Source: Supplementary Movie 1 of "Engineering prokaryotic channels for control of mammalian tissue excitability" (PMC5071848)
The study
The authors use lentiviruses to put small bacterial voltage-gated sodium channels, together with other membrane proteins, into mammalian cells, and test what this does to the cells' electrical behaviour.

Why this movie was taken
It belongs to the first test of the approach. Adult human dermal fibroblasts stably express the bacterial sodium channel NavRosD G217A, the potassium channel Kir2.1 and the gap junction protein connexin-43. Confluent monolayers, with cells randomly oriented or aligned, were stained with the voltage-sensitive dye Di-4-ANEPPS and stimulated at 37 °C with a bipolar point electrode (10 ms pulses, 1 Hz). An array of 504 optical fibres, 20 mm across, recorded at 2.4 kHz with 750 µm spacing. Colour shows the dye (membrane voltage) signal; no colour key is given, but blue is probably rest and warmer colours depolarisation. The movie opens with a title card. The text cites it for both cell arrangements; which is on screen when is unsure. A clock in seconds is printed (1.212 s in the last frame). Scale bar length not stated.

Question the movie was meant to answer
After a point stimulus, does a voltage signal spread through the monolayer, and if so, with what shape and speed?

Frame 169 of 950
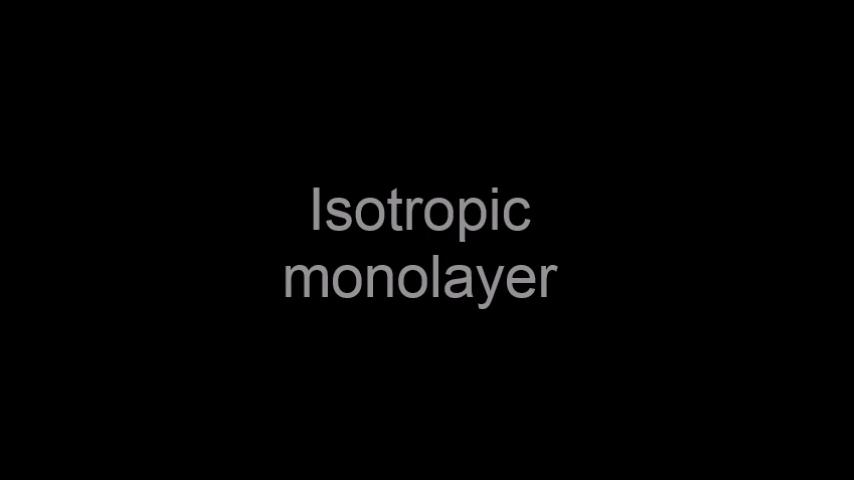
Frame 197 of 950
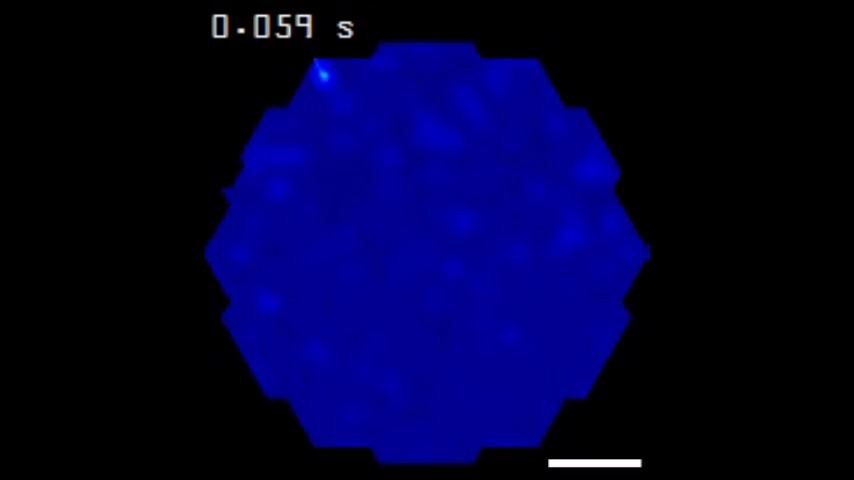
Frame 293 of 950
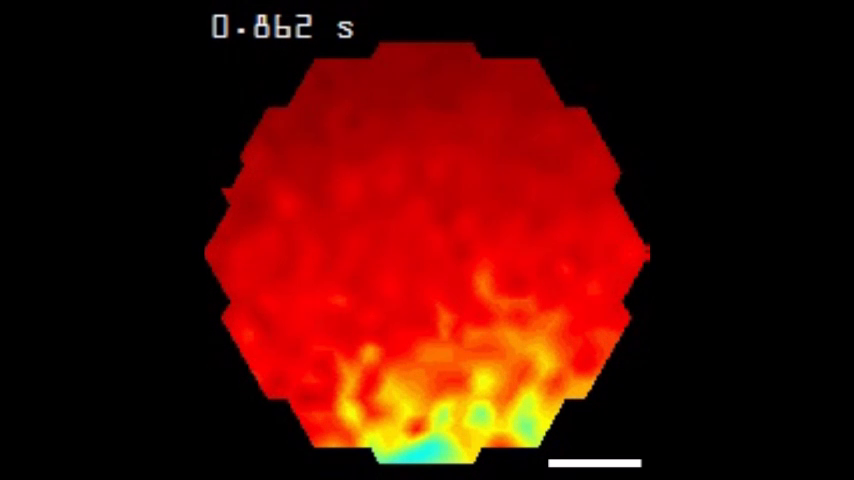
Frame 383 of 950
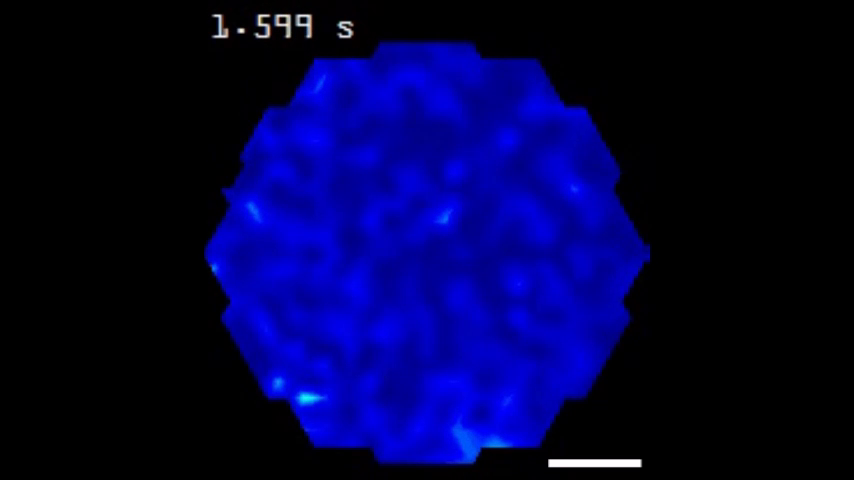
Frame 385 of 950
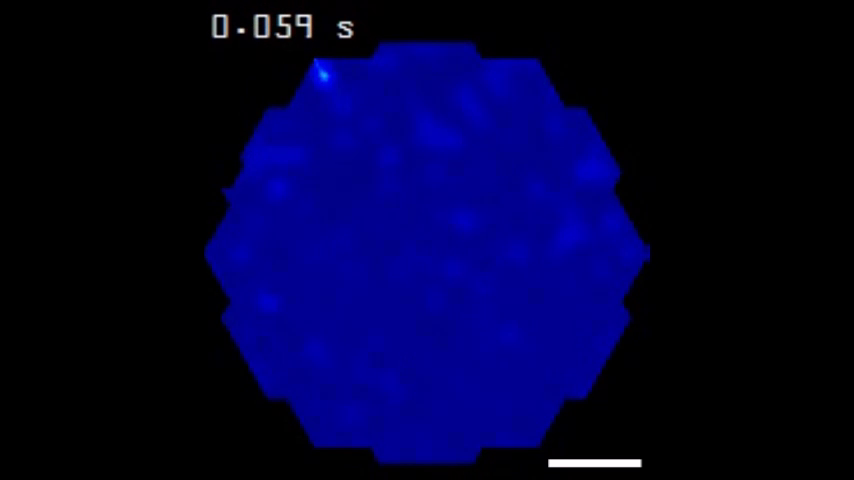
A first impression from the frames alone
The recovery boundary is flatter than the activation arc, so the lateral edges seem to have shorter action potentials than activation order predicts. Seen: activation spreads as an arc roughly centred on the entry site (0.354 and 0.567 s), so the side edges at mid-field fire clearly after the centre. Yet at 1.222 s, and at 1.197 s in the replay, the recovered boundary runs almost straight across the field, with only a modest tilt, and at 1.009 s the edge on one side is as recovered as the centre or more so. Inference: if duration depended only on how late a cell fired, recovery should stay concentric with the source. An additional position-dependent shortening is needed. Candidates are a sealed tissue border nearby that removes downstream load, shorter intrinsic action potentials in peripheral cells, lateral current through connexin-43 straightening the recovery boundary, or different signal quality at edge fibres. The notes describe only a source-to-far-edge gradient.

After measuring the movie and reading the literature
Cells near the dish rim recover sooner
In one recorded beat of a sheet of skin cells made electrically excitable, the pulse lasts about 13% less time at the sides than in the middle, so recovery crosses mid-field almost straight although activation arrived as an arc; a shorter pulse near the rim, beyond what firing order explains, was measured in 4 of 4 recordings, but its cause is untested.

The movie shows engineered human fibroblasts, randomly oriented, paced near the bottom of the field. The reader noticed that activation is an arc while recovery crosses mid-field nearly straight. Converting colour to a voltage index and timing frames from the clock confirms this for this one beat. At mid-height the sides fire 58-98 ms after the middle, yet reach half recovery 29 ms later on the left and 27 ms earlier on the right. The pulse lasts about 740 ms in the middle and 640 ms at the sides. The activation contour is curved (-0.037 per mm); the recovery contour is not (+0.004±0.004). Nearer the source and the far edge recovery is still arched. The replay is the same beat.

What repeats is narrower. A pulse shorter at the rim than linear activation order predicts is in 4 of 4 recordings, from -97 ms (RosD aligned) to -19 ms (SheP aligned). The straight line is not: in the only other random sheet flattening is partial. Noise does not explain the deficit, but slow baseline drift is not excluded.

The cause is untested. The obvious candidate is known: coupled cells share current, lengthening the pulse near the source and shortening it at borders, as stated for heart tissue in PMC3792354. The coverslip ends about 1 mm outside the field. Blurring the activation map over 2-3 mm with a sealed border reproduces 38-61% of duration variance in the four recordings, and nearly all the rim deficit in SheP aligned.

Three results go against coupling alone. A rim deficit remains in the other three recordings. The deficit grows with outward delay, as a border predicts, in only 1 of 4, and the rim is short even where the wave runs inward, though nearness to the source confuses this. Simulated uniform sheets give at most about 12 ms, about 2 ms or the reverse near the real speed, against about 100 ms seen; their parameters were mine. An intrinsic rim gradient is not established either: the dome centre wanders, and this sheet's residual map hardly matches the others. A sheet with a distant border, or central pacing plus an expression map, would decide.

In what I read, the source paper maps only activation (Fig. 1i,j, 2l) and gives single APD numbers; Supplementary Fig. 1 and Figs 3-6 were not opened. I call it a real, modest new case of a known kind, with its cause open.

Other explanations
1. Shorter intrinsic APs in rim cells (density, expression, temperature). For: uniform-cell simulations too weak; a dome in X,Y adds to AT (R2 0.35 to 0.48, RosD random); higher BacNav-Kir expression lengthens sheet APD80. Against: no density or expression map seen; dome centre unstable (from (-0.7,5.0) to (2.5,-6.4) mm with AT in the model); residual maps of RosD random correlate only 0.16-0.21 with the others. About 35% as main cause.

2. Optical, drift or display effect at edge fibres. For: residuals correlate with end baseline (rho 0.54); signals are normalised to full range so amplitude cannot be tested; residuals correlate 0.64-0.84 among three pairs of recordings. Against: independent of noise, present at 20, 50 and 80%; after a dome is removed pair correlations range from -0.37 to +0.35, so no consistent fixed fibre pattern. About 20%.

3. APD simply follows AT. Incomplete: 35% of variance in RosD random, and a rim deficit left in 4 of 4. Only a linear dependence was excluded; in SheP random the AT slope changes sign (+0.41) once a dome is included, so AT and position are hard to separate there.

4. Recovery concentric with the source. Rejected at mid-field in this recording only; partly holds lower down and at the top.

5. Duplicated or skipped frames. Rejected.

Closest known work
Nearest, opened in passages: PMC3792354, rat heart and pig wedge mapping with simulations. Same: APD falls with AT (slopes -1.03 rat, -0.26 pig); it states that gradients are greatest at pacing sites, tissue boundaries and slow directions (citing Zubair 1994), and that Cherry and Fenton 2011 found boundaries shorten APD in homogeneous tissue. Differs: heart tissue, not flat engineered fibroblast sheets; it reports that plateau APs weaken the effect. Left as new: the measured rim deficit in 4 engineered sheet recordings, and its size.

PMC3163047 (Cherry and Fenton 2011): not in the open collection, known only through PMC3792354.

PMC3564921 (opened in passages): Kir2.1/Nav1.5/Cx43 myofibroblasts; cell APDs, no APD-versus-edge map in those passages.

PMC4208367, PMC4188572 (abstract openings only): structure, loading and dispersion.

PMC8810800 (abstract opening only): later BacNav work.

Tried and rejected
- Replay as second sample: same data.
- Noisy edge fibres: no difference between halves. Baseline drift: not excluded (rho 0.54).
- Fixed per-fibre artefact: pair correlations after dome removal -0.37 to +0.35.
- Linear AT alone: insufficient.
- Direction test of the sealed border: expected sign in 1 of 4.
- First tissue simulation failed; checks ran with parameters chosen by me, not the paper's fitted set, so "too weak" is suggestive only.
- Stable dish-centred dome: not found.
- Cardiomyocyte and fibrosis movies viewed, not measured.
- Not run, no calls left: isochrone curvature in the other three recordings, drift-corrected APD, remaining figures.

